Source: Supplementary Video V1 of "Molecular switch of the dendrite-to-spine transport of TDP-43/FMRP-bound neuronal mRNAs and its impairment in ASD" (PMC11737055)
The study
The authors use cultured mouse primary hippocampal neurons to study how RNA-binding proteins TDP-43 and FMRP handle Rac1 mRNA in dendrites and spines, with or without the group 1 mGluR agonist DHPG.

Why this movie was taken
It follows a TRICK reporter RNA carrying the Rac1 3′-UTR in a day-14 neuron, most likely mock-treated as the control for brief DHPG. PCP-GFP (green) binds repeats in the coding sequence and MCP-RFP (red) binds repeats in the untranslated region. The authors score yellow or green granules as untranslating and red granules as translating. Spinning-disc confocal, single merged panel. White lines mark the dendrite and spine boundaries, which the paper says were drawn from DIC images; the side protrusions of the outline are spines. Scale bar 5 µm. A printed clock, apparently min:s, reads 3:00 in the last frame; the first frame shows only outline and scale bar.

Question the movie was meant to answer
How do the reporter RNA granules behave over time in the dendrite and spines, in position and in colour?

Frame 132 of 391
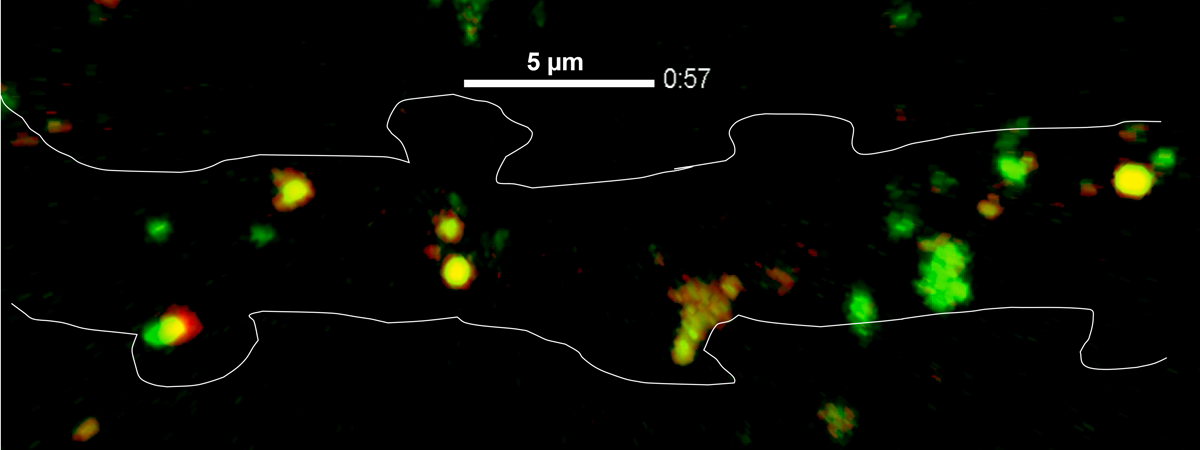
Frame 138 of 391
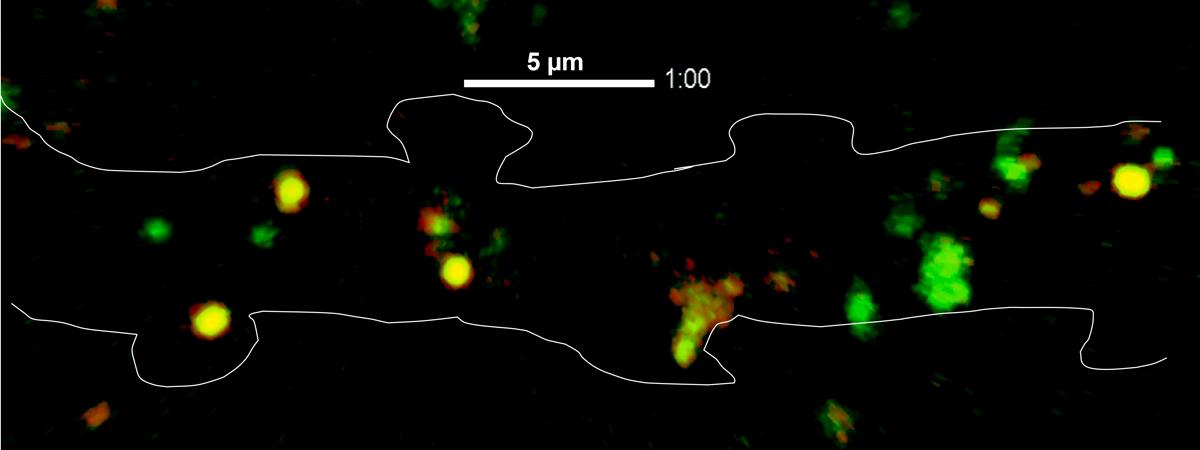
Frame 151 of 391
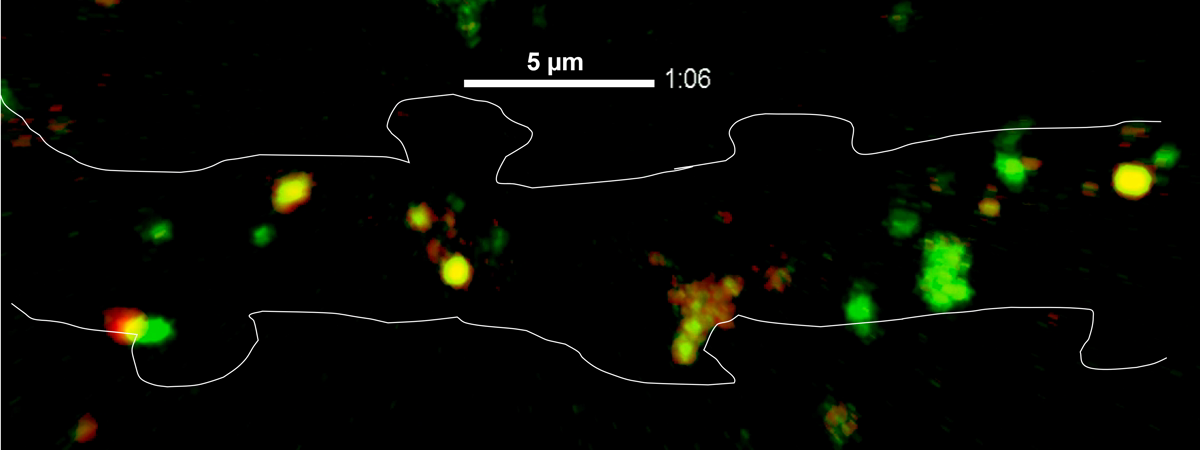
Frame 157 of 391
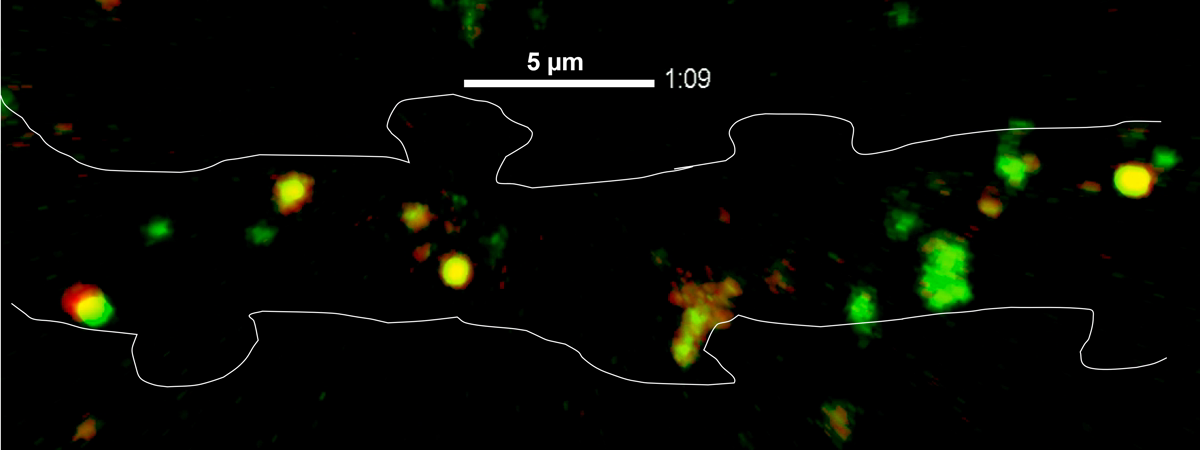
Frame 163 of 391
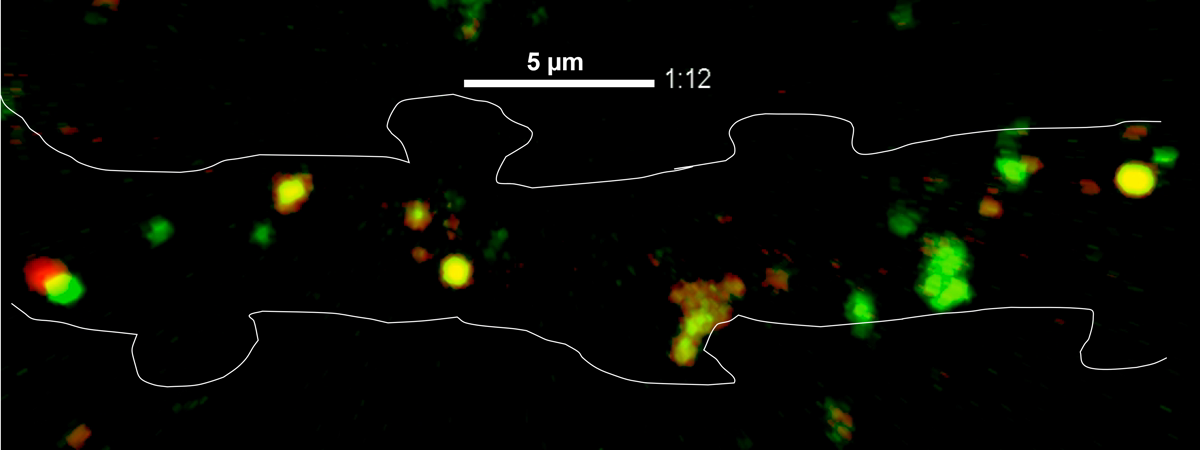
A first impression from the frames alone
The MCP-RFP lead over PCP-GFP scales with the next step, so the two-colour offset works as a built-in speed gauge. Seen: in each large step MCP-RFP lies ahead of PCP-GFP, in the direction PCP-GFP moves next, in both travel directions. Using the distances in the notes, the lead divided by the following PCP-GFP step is about 0.3-0.4 at 0:57, 1:03, 1:06, 1:09, 1:12, 2:15 and 2:24, although the steps range from about 1.0 to 2.3 µm. Inference: a fixed exposure lag of roughly 1-1.3 s within each 3 s cycle and fairly steady runs explain this without translation or granule splitting. Departures from the ratio then reveal hidden behaviour. The 0.6 µm lead at 0:18 with no net step suggests an out-and-back lurch within 3 s, and the large lead before a short step at 1:54 suggests a run that stopped early. The same offset would produce false 'translating' granules in colour scoring, and more of them wherever transport is faster, so a treatment that changes motility could look like a change in translation.

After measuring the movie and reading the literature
A moving granule's red image leads its green
In one movie, the red image of one moving RNA granule sits ahead of its green image in the direction it travels next, most simply because red was recorded about a second after green; the gap shows movement but varies too much to measure speed.

No test of cause was possible: there is no exposure metadata, no reversed channel order and no simultaneous recording. What follows is one granule in one movie.

A bright RNA granule carrying both reporters moves right, runs back to the left edge, then travels right in stages and parks beside another granule at about 2:27. During runs its red and green images separate by up to 1 µm and overlap again later, within one 3 s cycle after the two largest separations.

I tracked both colours at all 61 time points. In 20 of 20 steps above 0.3 µm, red lies ahead towards where green will be next, in both directions. The lead is about a third of the next step (slope 0.33, r 0.85), and the previous step adds nothing. A fixed misalignment cannot reverse sign, and real splitting should not follow travel direction and then disappear. Capturing green first and red about a second later fits best. That order and lag are inferred.

The stronger claim fails. The seven quoted steps give ratios of 0.29-0.42, but comparable steps at 0:54, 1:45 and 1:51 give 0.07-0.13. In ten steps above 0.8 µm the ratio varies by 46%. The offset shows movement and direction but is a poor speedometer. The 40 smallest steps show almost no relation, and at 0:18 the lead opposes the next net step. An out-and-back lurch could explain 0:18; this is untested.

Other evidence against or neutral: green blur rises with lead overall, but is slight or absent in several fast frames, and red elongates too. Slopes from near-stationary granules reflect shared noise. MOESM33 gives a slope of only 0.11 and no preference for the next step. MOESM31 and MOESM32 could not be read reliably. The matching DHPG movie was viewed, not tracked.

The Methods say simultaneous excitation. Fig. 1A, Fig. S1 and Tables 1 and 2 do not show the offset. The authors count roughly half-red area as translation. This granule passes that mark at two time points by whole-granule area and eight by red area, by my thresholds rather than theirs. Whether this biases the DHPG comparison cannot be told: anterograde velocity falls, but bidirectional movement and spine entry rise.

The artefact is in print: moving two-colour particles falsely appear as two single-colour ones during slow channel switching (PMC4658086). What remains is a caution about this movie, not a biological finding.

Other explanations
1. Fixed registration or chromatic shift: excluded as the main cause; the lead reverses with direction and the static offset is about 0.01-0.03 µm.
2. Granule splitting or PCP-GFP loss by translation: under 4%; the lead follows travel direction and the colours overlap again after each large separation.
3. Stretched or polarised granule pulled red-end first: about 4%; needs separations near 1 µm, and should follow recent motion, which adds nothing. Not tested by simultaneous imaging.
4. Interleaved z-stacks or other acquisition order: about 5%, a timing variant that cannot be separated here.
5. Effect on colour scoring and DHPG. Seen: in 8 of 61 time points at least half this granule's red area is free of green (18, 63, 66, 72, 96, 114, 135, 144 s); by whole-granule area only 2 of 61 exceed half (135 and 144 s: 0.55, 0.51; resting median 0.19). My threshold is not the authors' manual scoring. Direction of any treatment bias: cannot tell. Under DHPG anterograde velocity falls (0.33 to 0.12 µm/s), retrograde barely changes (0.24 to 0.21) and the moving fraction is slightly lower (29.6 to 26.6%), which would lower false red. But bidirectional movement rises and dendrite-to-spine transport rises from 2.2 to 9.4%, which could raise it in the scored region. No rescoring was done in DHPG.

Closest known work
Nearest, opened in passages: PMC4658086. Same: a moving two-colour particle can falsely look like two adjacent single-colour particles when channels switch slowly, harming colocalisation. Different: axonal transport and illuminator design, no translation reporter. Also opened in passages: PMC3984138, non-simultaneous channels and an association measure tolerant of delay; no lead-versus-next-step test in the passages. Seen only as search entries: PMC5132087, PMC9718525, PMC6639396. Left as new: only that this known artefact probably occurs in this TRICK movie and can meet a 50%-red area rule.

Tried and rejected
Constant lead/step ratio (0.07-0.42 in ten steps >0.8 µm). Lead as memory of the previous step (0.03). Stationary-granule slope as a positive control (shared green noise). Motion blur as independent proof (mixed). MOESM31 and MOESM32 centroids (track jumps, overlay). First stationary-granule run (wrong coordinates; redone). Clear repeat in MOESM33 (small slope, no next/previous distinction). My earlier statement that the DHPG bias must run against the paper's effect: withdrawn, because bidirectional movement and spine entry rise.

